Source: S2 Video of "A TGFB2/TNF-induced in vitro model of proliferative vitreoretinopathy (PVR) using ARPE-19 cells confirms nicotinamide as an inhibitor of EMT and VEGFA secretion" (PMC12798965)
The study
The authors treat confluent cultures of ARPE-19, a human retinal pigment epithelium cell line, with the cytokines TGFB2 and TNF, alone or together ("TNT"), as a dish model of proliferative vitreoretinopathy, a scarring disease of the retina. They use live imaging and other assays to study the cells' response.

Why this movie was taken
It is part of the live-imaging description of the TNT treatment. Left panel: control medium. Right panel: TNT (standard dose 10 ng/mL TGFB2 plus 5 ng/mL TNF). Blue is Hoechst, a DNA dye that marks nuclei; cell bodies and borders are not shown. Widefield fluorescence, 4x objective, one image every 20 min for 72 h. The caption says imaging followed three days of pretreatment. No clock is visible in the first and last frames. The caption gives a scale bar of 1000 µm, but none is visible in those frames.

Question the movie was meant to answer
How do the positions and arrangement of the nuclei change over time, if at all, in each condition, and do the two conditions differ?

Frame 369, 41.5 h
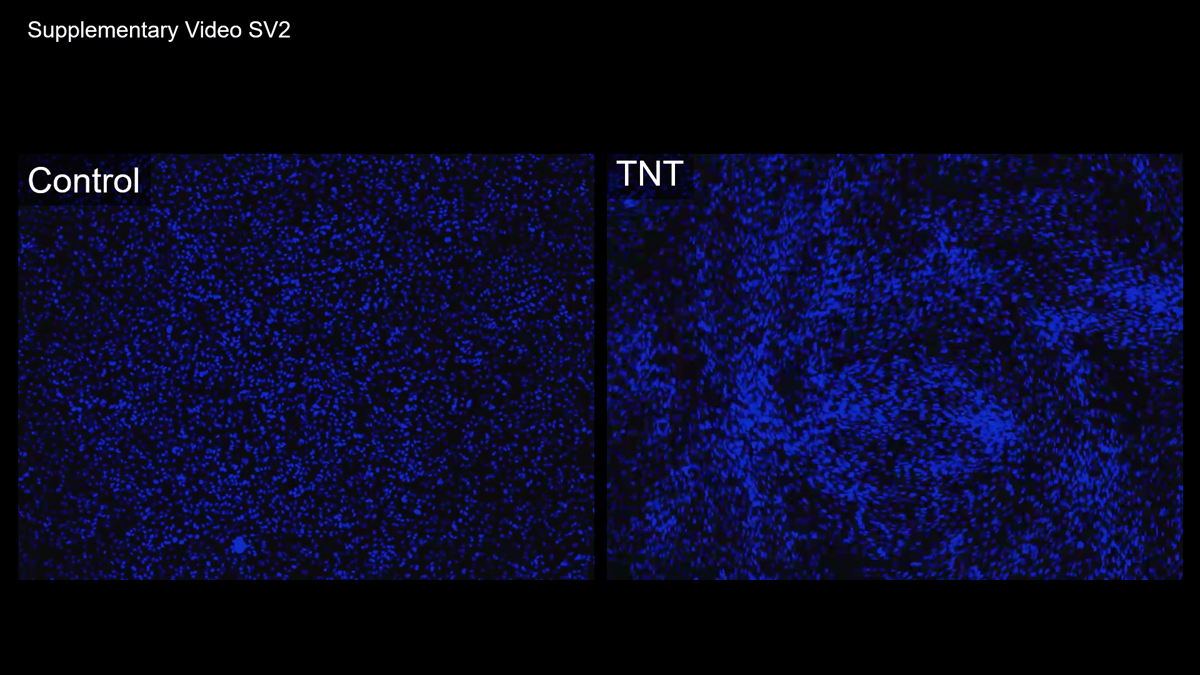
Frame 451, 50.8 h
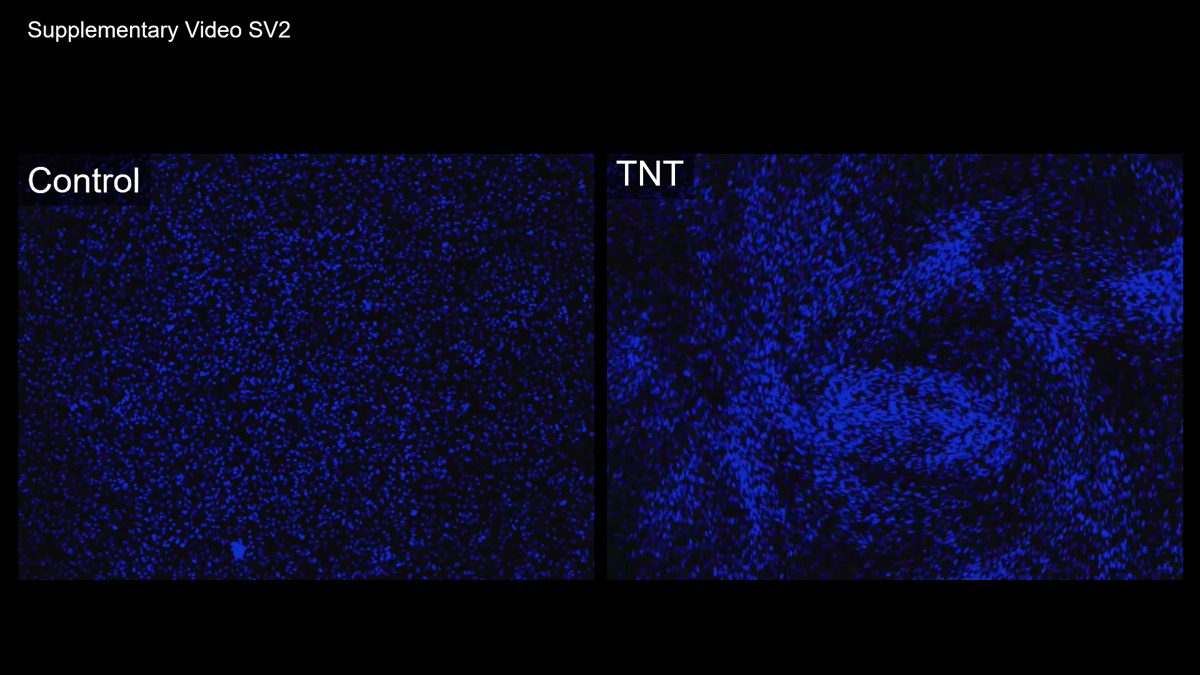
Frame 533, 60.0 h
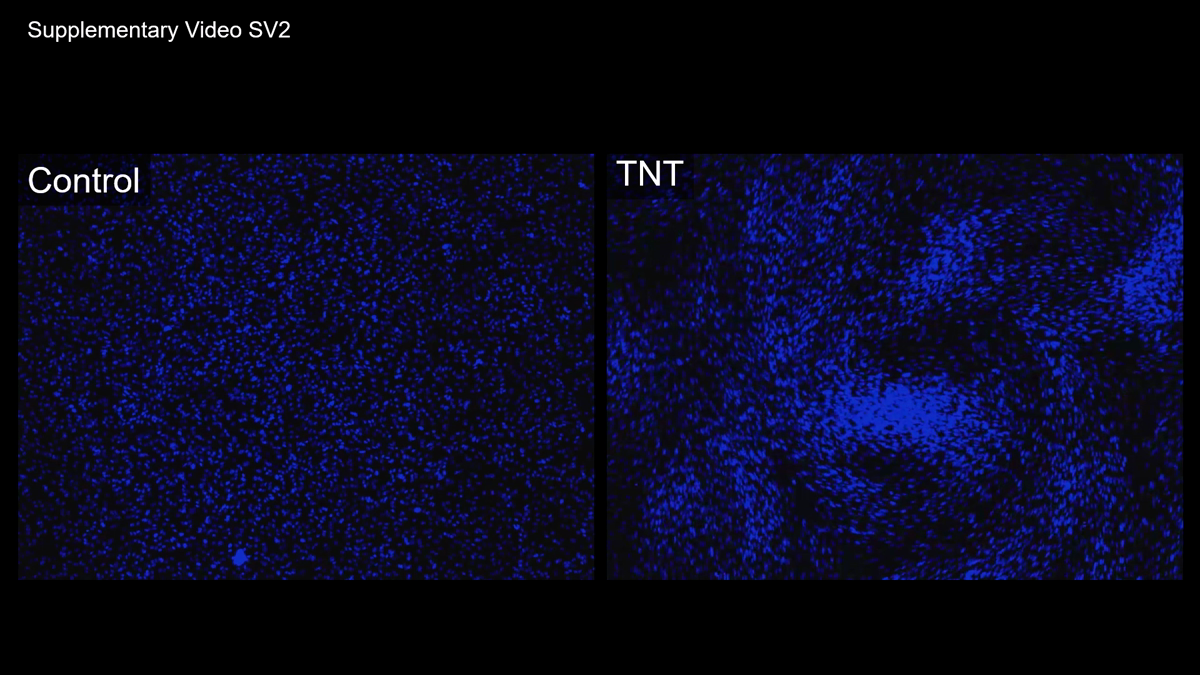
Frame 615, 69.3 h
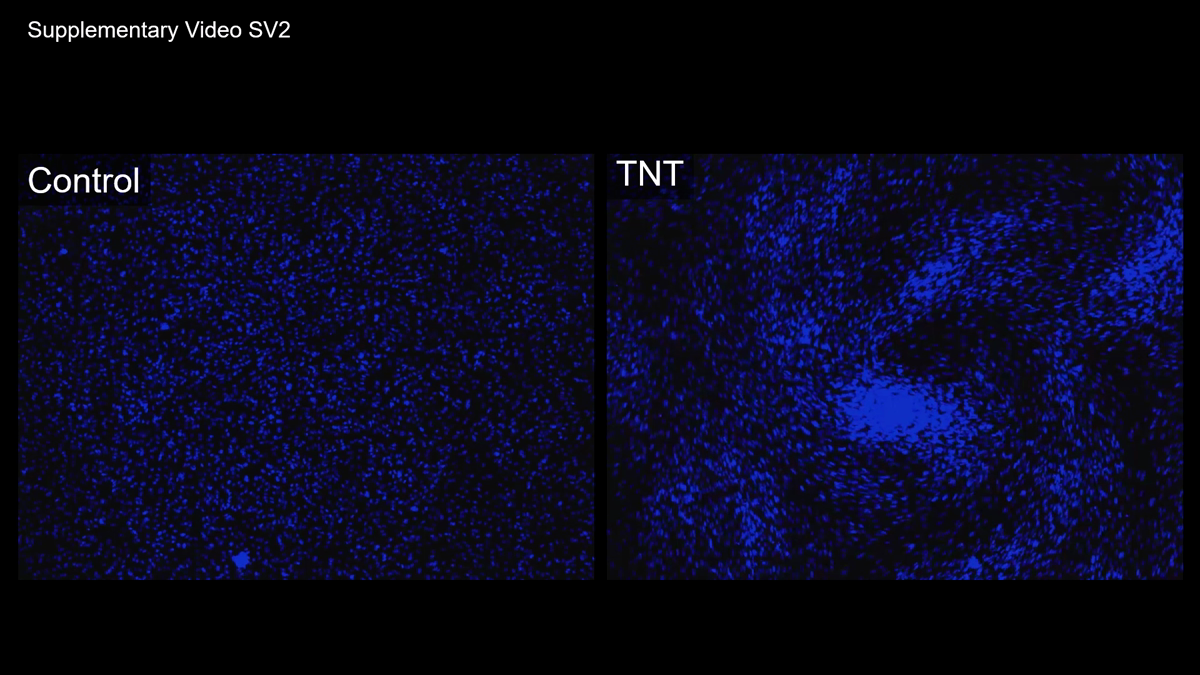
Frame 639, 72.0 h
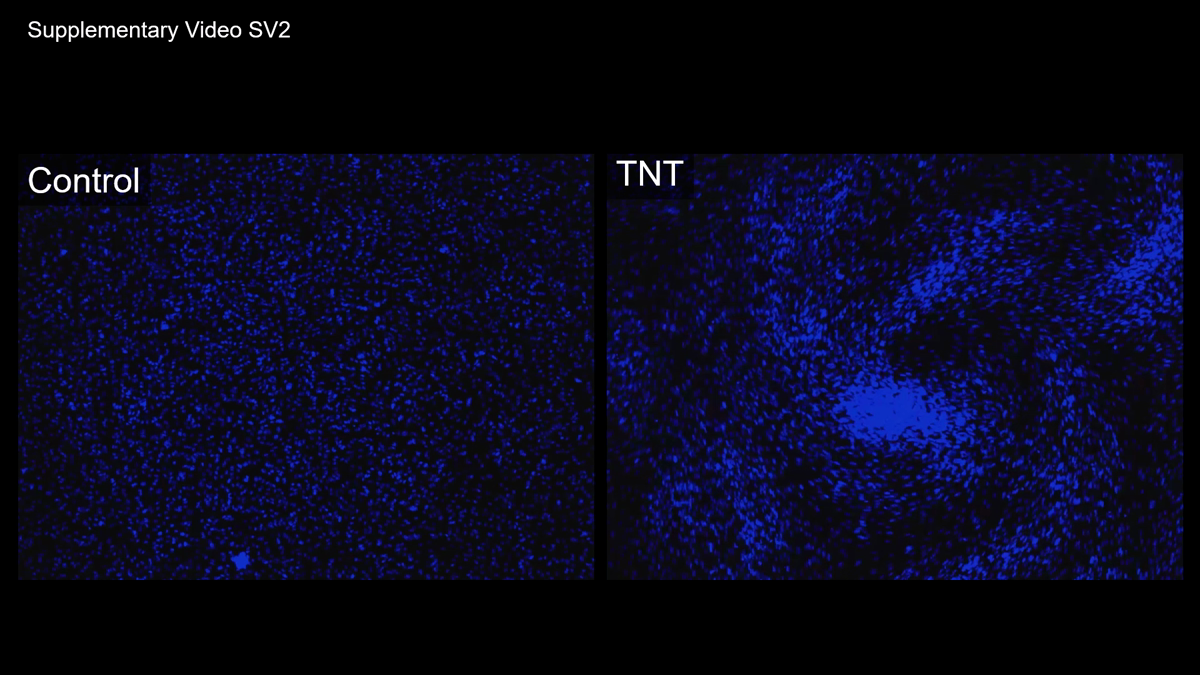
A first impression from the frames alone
The dense island shortens along the axis its nuclei share while its width barely changes, then becomes a blunt merged mound. Seen: at 50.8 h the island is a long band of separable, parallel nuclei. By about 60 h its dense part is roughly a third shorter at similar width (notes), its core merges, and the ends thin. By 65-66 h the core is almost solid. Random inward migration or plain adhesion should round an island from all sides. Shortening only along the alignment axis suggests directional pull by aligned actomyosin and matrix, like a contracting fibre bundle, with stacking absorbing the lost length. Inference: sliding along shared tracks could give the same shape, and neither force nor height is visible.

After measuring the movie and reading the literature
One cell island shortens, fed from its flanks
In one culture of scar-like retinal cells, one long dense island of nuclei became a shorter blunt mound with little change in its outlined width, and nuclear tracking shows that cells arriving from the flanks kept that width up, so the outline alone is not evidence of a fibre pulling along one axis.

The cause of the shape change cannot be tested in this movie: there is no force, cut, myosin block or height. What follows concerns 1 island in 1 field; 0 of 2 other islands in it shorten the same way, and none of the 3 other movies gives an independent repeat.

When ARPE-19 cells receive TGFB2 plus TNF they become spindle-shaped, stream and pile up. The first reader saw the central island shorten along the axis its nuclei share and suspected a contracting fibre bundle.

The shape change is seen. At a fixed coverage threshold the dense region goes from 885x229 µm at 50.8 h to 503x224 µm at 66.4 h. The constant width is less secure: second moments shrink 22-28% across against 31-49% along, and half-maximum width falls 15%. It starts as an eye-shaped ring that fills in, and its central nuclei lie along the axis at 42-48 h.

An outline cannot separate lengthwise pull from arrival on all sides, so I linked nuclei between images; imposed strains are recovered. Convergence along and across is similar at 51-61 h. Tracing the 66.4 h outline back to 53 h shows that 39-62% of its area began outside the earlier outline, nearly all from the flanks and 0-2% from the ends, in 12 of 12 settings. That traced material closed at least as much across as along. Flank arrivals therefore replenish the outlined width.

Several results go the other way. Material already inside the 53 h outline shortens more along than across (23-31% against -1 to 18%), although smoothing may blunt transverse flow. The smallest boxes favour the long axis at 46-51 h, and every box favours it after 61 h. Simple contraction models leave the island too long. A partial axial pull is not excluded. Sliding is also possible, since flank nuclei move mainly parallel to the axis.

The paper prints this field at 48 and 72 h (S3 Fig) and describes migration toward foci followed by piling-up. Aggregation of ARPE-19 under these cytokines was known (PMC5515442), as was stronger contraction along alignment in detached fibroblast sheets (PMC13274700). What remains new is the axis-resolved inflow to one aggregate. The observation is partly confirmed; the fibre-pull reading is not supported, nor excluded.

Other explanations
1. Directional pull along the axis, like a contracting fibre bundle (about 18%). For: points a-c above; detached aligned fibroblast sheets contract more along alignment (PMC13274700). Against: transverse closure is comparable at 51-61 h; the width is sustained by flank arrivals; 0 of 2 other islands shorten. Untested: force, recoil, myosin.
2. Sliding along shared tracks (about 14%, may coexist). For: flank nuclei move mostly parallel to the axis, rms 8.5-11 µm/h along against 5-6 across, 46-66 h. Against: ends lack this bias, and 0-2% of the final outline came from beyond the ends.
3. Display or threshold artefact as the whole cause (about 5%). For: clipping, falling panel brightness, width depends on the measure. Against: length loss appears in every measure and in the published 48 and 72 h images.
4. Drift or splice (at most 3%): boxes elsewhere average near zero strain.

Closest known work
Nearest for the phenomenon: PMC5515442 (opened, passages): ARPE-19 with TNF plus TGFB2 become spindle-shaped and gather into piled-up aggregates in 48-72 h. Same outcome; no axis-resolved motion in passages read.
Nearest for the mechanism: PMC13274700 (opened, passages): detached aligned fibroblast sheets contract 0.70 along and 0.49 across, near isotropic when unpatterned; different cells, detached.
PMC10019763 (opened, passages): myoblasts flow into stationary +1/2 defects, density rises, layers form; different cells.
PMC12798965 (source; opened): same field, aggregation and shapes shown.
PMC8478414 (abstract only): fibroblasts condense in confined monolayers.
Left as new: only the axis-resolved inflow to 1 aggregate.

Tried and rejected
Structure-tensor alignment was weak (coherence about 0.1-0.2), so separable nuclei were segmented; too few remain after 50 h. Whole-window correlation flow is kept only as a cross-check; an advected ellipse gave -16% length and -19% width by 66.4 h. Brightness as a proxy for layers was rejected because of clipping. The warp model from 50.8 h was uninformative because the contour is fragmented. My earlier wording that convergence is 'only' axial after 61 h was dropped after the box test.

